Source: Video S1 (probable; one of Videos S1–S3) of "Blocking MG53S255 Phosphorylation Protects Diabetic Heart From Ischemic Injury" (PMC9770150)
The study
MG53 (mitsugumin 53) is a striated muscle-enriched protein known as a component of the cell membrane repair machinery, and it also acts as an E3 ubiquitin ligase that affects insulin signalling. The authors study its phosphorylation at serine 255, using a mutant in which this serine is replaced by alanine (S255A), in cultured cells and in rodents.

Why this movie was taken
It is part of a membrane repair test. C2C12 mouse myoblasts are treated with saponin, which perforates the cell membrane, and incubated with a purified protein: human serum albumin (HSA, control), recombinant human wild-type MG53, or recombinant human MG53-S255A. Green is the fluorescent dye FM1-43, used to trace dye entry into cells. One panel, with no labels, clock or scale bar in the frames seen. From the file order this is probably the HSA condition, but that is unsure. The frame interval and the moment of saponin addition are not stated.

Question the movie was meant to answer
Does FM1-43 fluorescence in the cell change over time with saponin, by how much, and where?

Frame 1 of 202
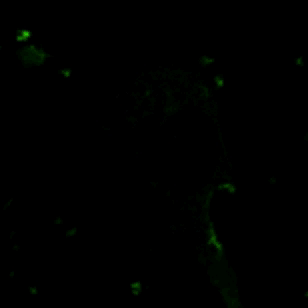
These are C2C12 myoblasts, muscle precursor cells whose cholesterol-containing plasma membrane normally keeps charged molecules out. FM1-43 reports on that barrier: it is weakly fluorescent in water, brightens when it inserts into lipid, and cannot readily cross an intact bilayer. It can stain the outer leaflet or enter by endocytosis, but a membrane breach exposes the far larger store of internal membranes. Saponin makes such breaches by complexing cholesterol. In other work, MG53 carried on vesicles moves to the injury site in C2C12 cells and helps patch it (PMC7827922); albumin should lack that activity. The protein given to this cell is uncertain: the paper's other two movie files are numbered first and third, so if files follow the order HSA, wild type, S255A, this would be wild-type MG53.

At this point the central myoblast holds little dye, consistent with a largely intact barrier. Only faint mottling marks part of its cytoplasm, perhaps endocytic vesicles or folded surface membrane, and a thin trace follows one edge. The broad dark interior may include the nucleus, but the dye alone cannot define it. An elongated process, possibly of a neighbouring cell, is somewhat more stained, with a bright patch along it that could be ruffled membrane or early damage. Scattered bright spots are probably membrane fragments that bind dye without needing a wound. Because the moment of saponin addition is unknown, this is a low-dye starting point and not a proven pre-injury state.

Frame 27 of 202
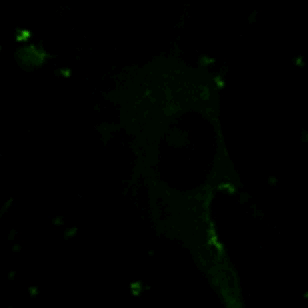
The myoblast's barrier still appears to be holding, with almost no FM1-43 gain over this interval. A faint stain now fills the cytoplasm, but it appears and vanishes on alternate frames, and the fragments outside the cell change in step, so the alternation belongs to the video and not to cycles of leak and repair. Comparing only like frames, cytoplasm beside the nucleus rises by about 5%. The bright membrane patches stay in place without clear growth, and no focal entry site spreads inward. A very small leak cannot be excluded.

The faint stain does reveal the cell's anatomy. FM1-43 marks membrane-rich cytoplasm around a dark oval, almost certainly the nucleus, whose interior has little lipid for the dye to bind. A dim patch within the oval may be a nucleolus or overlying cytoplasm. The cytoplasm runs into the stained elongated process, so that process probably belongs to this myoblast and not to a neighbour, as suggested earlier. Near the base of the process a small streak of cytoplasm has begun to lose its stain while its surroundings keep theirs, perhaps an organelle-free pocket starting to open.

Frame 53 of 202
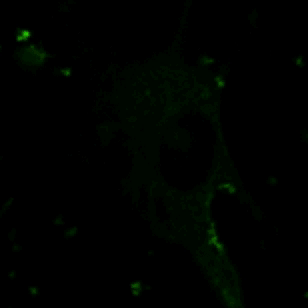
The myoblast shows no focal breach, but FM1-43 is now slowly accumulating across its cytoplasm. Between matching frames the cytoplasm around the nucleus brightens by almost a fifth, while the brightest fragments outside gain only about 5%, and more of the thin margin becomes visible. The bright membrane patches gain slightly, by just under a tenth. A small, spread-out rise fits dye settling into surface membrane, slow endocytosis or a very small diffuse leak, and these frames cannot separate them.

An organelle-poor pocket has opened in the cytoplasm near the base of the thick process. That area was stained at the start and is now dark, while the cytoplasm on both sides of it has kept or gained dye. A swelling vacuole, or a bleb that organelles do not enter, would exclude dye-binding membrane in this way; a local change in cell thickness is also possible. Elsewhere the cell keeps its spread shape, without retraction. A thin extension is easier to trace from the end opposite the thick process, fitting an elongated, attached myoblast; it was faintly visible earlier, so it is probably not new growth.

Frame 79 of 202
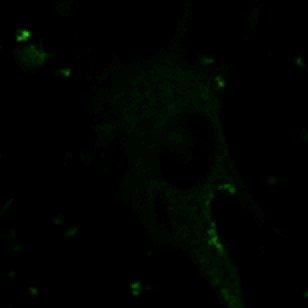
The myoblast is gaining FM1-43, slowly and over its whole area. Between matching frames the cytoplasm around the nucleus brightens by almost another fifth while fragments outside stay level, so the cell itself is taking up dye. The stain also reaches further toward the cell's thin margins, and the dark nuclear region looks less empty than before. The bright membrane patches change little. Slow endocytosis, labelling of surface membrane, or a very small, diffuse leak would all fit; no entry front points to one wound.

The dark pocket near the base of the thick process is wider and has a clearer edge, and a second, smaller dark spot is appearing beside it. Growth of such pockets suggests swelling vacuoles or blebs, although a boundary membrane is not yet resolved around them.

A small rounded patch within the nuclear oval stands out even when the surrounding cytoplasm looks faint, so it is probably a discrete structure: a nucleolus, a fold of nuclear envelope, or membrane lying above or below the nucleus. The patch was present earlier, so it is not evidence of new entry. The cell remains spread, without retraction.

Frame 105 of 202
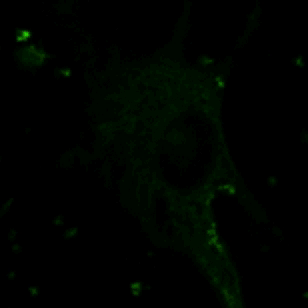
The myoblast is taking up FM1-43 faster than before, still without a single breach. Between matching frames the cytoplasm around the nucleus brightens by about a quarter, more than in either of the two previous intervals, while the brightest fragments outside hardly change; a few faint fragments do gain some signal. A thin lobe on the side away from the thick process and more of the slender extensions are now stained. Traces of these were visible before, so they are probably stained more completely and not newly grown.

Thin margins hold little internal membrane, so their stain probably comes largely from the plasma membrane itself. The gain near the nucleus, where internal membranes are abundant and now look granular and net-like, suggests dye is also reaching the interior, by endocytosis or through many tiny saponin pores. A single large wound is less likely, since no bright front spreads from one edge.

The two bright membrane patches part ways. The one along the process breaks into beads and its brightest part dims by about 15%, while the one nearer the nucleus brightens. Bleaching should dim both, so the first may be folded membrane that is being smoothed out, moved or internalized. The dark pocket near the process base persists, with its small neighbour now distinct.

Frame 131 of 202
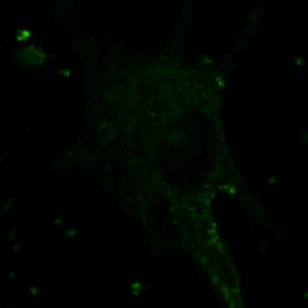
The myoblast is now clearly taking FM1-43 into its interior, still without an obvious wound. Between matching frames cytoplasm near the nucleus brightens by a fifth to almost a third, most between the nucleus and the thick process, and it has become granular. Small puncta are more numerous and distinct around the nucleus and along the thick process. One new punctum beside the nucleus emerged around frames 113–119 and has persisted and brightened. The brightest fragments outside stayed about the same; some faint ones gained a little, but less consistently than the cell, so a general rise in display brightness is unlikely.

Puncta suggest dye in endosomes or other internal membranes, so surface labelling now explains less of the signal. Endocytosis is the simplest route. Scattered saponin pores could also admit dye to internal membranes, and the two may be linked: in other cells, pores dispersed over the membrane activate endocytosis, which repair of that damage needs (PMC10667805). The bright patch along the process continues to break up and dim. The nucleus remains dark compared with the cytoplasm, and the cell stays spread, arguing against large-scale rupture.

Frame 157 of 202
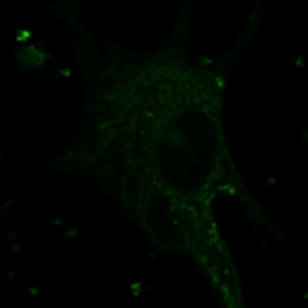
The myoblast keeps loading FM1-43 onto its internal membranes across the whole cell body. Between matching frames cytoplasm near the nucleus brightens by about another fifth and shows fine strands as well as grains, while fragments outside are unchanged or slightly fainter, so brighter display is not the cause.

The strands could be endoplasmic reticulum or mitochondria. If so, some dye has probably reached the cytosol through small saponin pores, since endocytosis alone should give mainly puncta; surface folds remain possible. The punctum beside the nucleus grew brighter and shifted slightly, as an endosome might, and a fainter one appeared nearby.

The rounded dark pockets near the base of the thick process have clearer outlines, and a further ring-like one has become distinct beside them. The first pocket opened in stained cytoplasm early in the movie, so at least that one formed or swelled during imaging. They may be vacuoles, or blebs that organelles have not entered; in other cells, pore-forming injury can produce both blebs and vacuolated endoplasmic reticulum (PMC6420883). The nucleus remains comparatively dark with a sharper border, and no entry front indicates gross rupture.

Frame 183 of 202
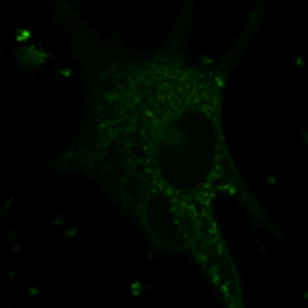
The myoblast's uptake of FM1-43 is speeding up, most clearly where organelles crowd around the nucleus. Between matching frames the perinuclear cytoplasm brightens by about 30%, almost twice as fast as in the preceding interval, while fragments outside stay about the same, so the gain belongs to the cell. The thick process gains only about a tenth. New or brighter puncta form a chain along the nuclear border toward the thick process, and the cytoplasm on the opposite side of the nucleus has become more granular.

Grains now stand out more than strands, which shifts the balance back toward endosomes and lysosomes, where endocytosed dye collects. An accelerating gain could mean that endocytosis has been stimulated, or that saponin pores are accumulating faster than they are repaired and exposing ER or mitochondria; the dye alone cannot separate these routes.

The patch within the nuclear oval brightened along with the cytoplasm and merges with it at one side, so overlying cytoplasm or a nuclear-envelope fold now seems likelier than a nucleolus. A faint rim encloses the largest dark pocket near the process base, so a membrane probably bounds it, as in a vacuole or a bleb lying over the thin margin. With no entry front or retraction, uptake is still spread through the cell and not a gross rupture.

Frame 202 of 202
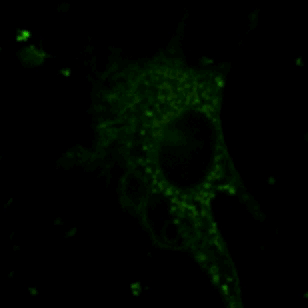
The myoblast takes up FM1-43 faster than at any earlier time, right up to the end of the movie and without gross rupture. Between matching frames perinuclear cytoplasm gains about another quarter in fewer than 20 frames, some one and a half times the preceding rate, while fragments outside stay level. The thin margins still gain slightly; they look reduced in the last frame only because it is one of the dimmer alternate frames. The chain of puncta along the nuclear border holds its position, as expected of dye retained in endosomes or lysosomes, though small saponin pores could still add to it.

Faint rims now outline the rounded compartments near the process base, including the small one that earlier showed only as a dark spot. This strengthens the reading that each is bounded by membrane: dye in the boundary fluoresces, while an interior without membranes stays dark. Swollen endosomes, macropinosomes, dilated ER or blebs would all look like this.

Over the whole movie the stain rises about four- to fivefold around the nucleus and about twofold in the thick process, on the movie's own brightness scale, and the nucleus stays comparatively dark. No plateau shows that the barrier has resealed. Diffuse permeabilization, stimulated endocytosis or both would fit, and one cell cannot show how well repair worked.

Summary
A myoblast's plasma membrane bars FM1-43 from the cytosol; dye brightens in lipid and reaches internal membranes through endocytosis or a breach. Saponin complexes cholesterol and can open pores, which repair must close.

Times are frame numbers because the interval is unknown. Brightness alternates every frame, outside the cell too, so only like frames are compared. The cell held little dye at first and hardly changed through frame 27. From about frame 30 its stain rose steadily, by almost a half around the nucleus by frame 79. By frame 105 thin margins were outlined, and by 131–157 puncta and fine strands were distinct. After 157 uptake accelerated: puncta lined the nuclear border, while cytoplasm on the nucleus's other side became densely granular. Dark pockets opened near the process base and later showed rims. The nucleus stayed comparatively dark, and the cell remained spread without an entry front. This fits diffuse permeabilization, stimulated endocytosis or both, not gross rupture.

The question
Largely answered for this cell. FM1-43 fluorescence rises throughout most of the movie and fastest at the end, without a plateau: compare frames 3, 105, 157 and 201. On the movie's brightness scale it rises about four- to fivefold in perinuclear cytoplasm, most between the nucleus and the process base, and about twofold in the thick process. It rises weakly at thin margins and over the nucleus. The brightest outside fragments change by about a tenth or less, so a general increase in display brightness cannot explain it. The folds are approximate, because faint early signal lies near the lowest displayed level.

Its cause cannot be assigned to saponin: the addition time is unknown and no untreated cell is shown. The protein is also uncertain. In the paper's first movie file a cell floods with dye and bulges by about frames 27–40, ending roughly three times brighter than this one. In the third, a cell stays faint until about frame 80 and ends near this cell's level. If the files run HSA, wild type, S255A, this cell had wild-type MG53 and both MG53 cells took up less dye than the HSA cell. One cell per movie, with unknown settings, cannot establish that.

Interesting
1. Rounded dark pockets open near the process base, the first in cytoplasm that was stained at the start (frames 15–53), and acquire rims (frames 157–202). They may be vacuoles, such as swollen endosomes, macropinosomes or dilated ER, or organelle-free blebs like the bulges in the first movie file. Confident that one formed during imaging, moderately confident that they are membrane-bound, unsure of identity. Test with 3D imaging, a cytosolic fluorescent protein, fluid-phase dextran and Rab5, LAMP1 or ER markers.

2. The bright patch along the process edge breaks into beads from about frame 80 and loses over a quarter of its peak brightness by 157–202, while the patch nearer the nucleus brightens. Folded surface membrane may have been flattened or internalized, perhaps removing damage. The opposite changes argue against bleaching; low confidence in internalization, since no transfer was tracked. Test with faster 3D imaging and dynamin inhibition.

3. Uptake accelerates late, with discrete puncta on the process side of the nucleus and finer grains on the opposite side (frame 202). Endocytosis at a constant rate should not accelerate, so endocytosis may be stimulated by damage, as dispersed pores do in other cells (PMC10667805), or pores may accumulate. The acceleration is clear, the cause uncertain. Test with organelle markers, uptake at 4 °C, and a membrane-impermeant nucleic acid dye to detect pores.

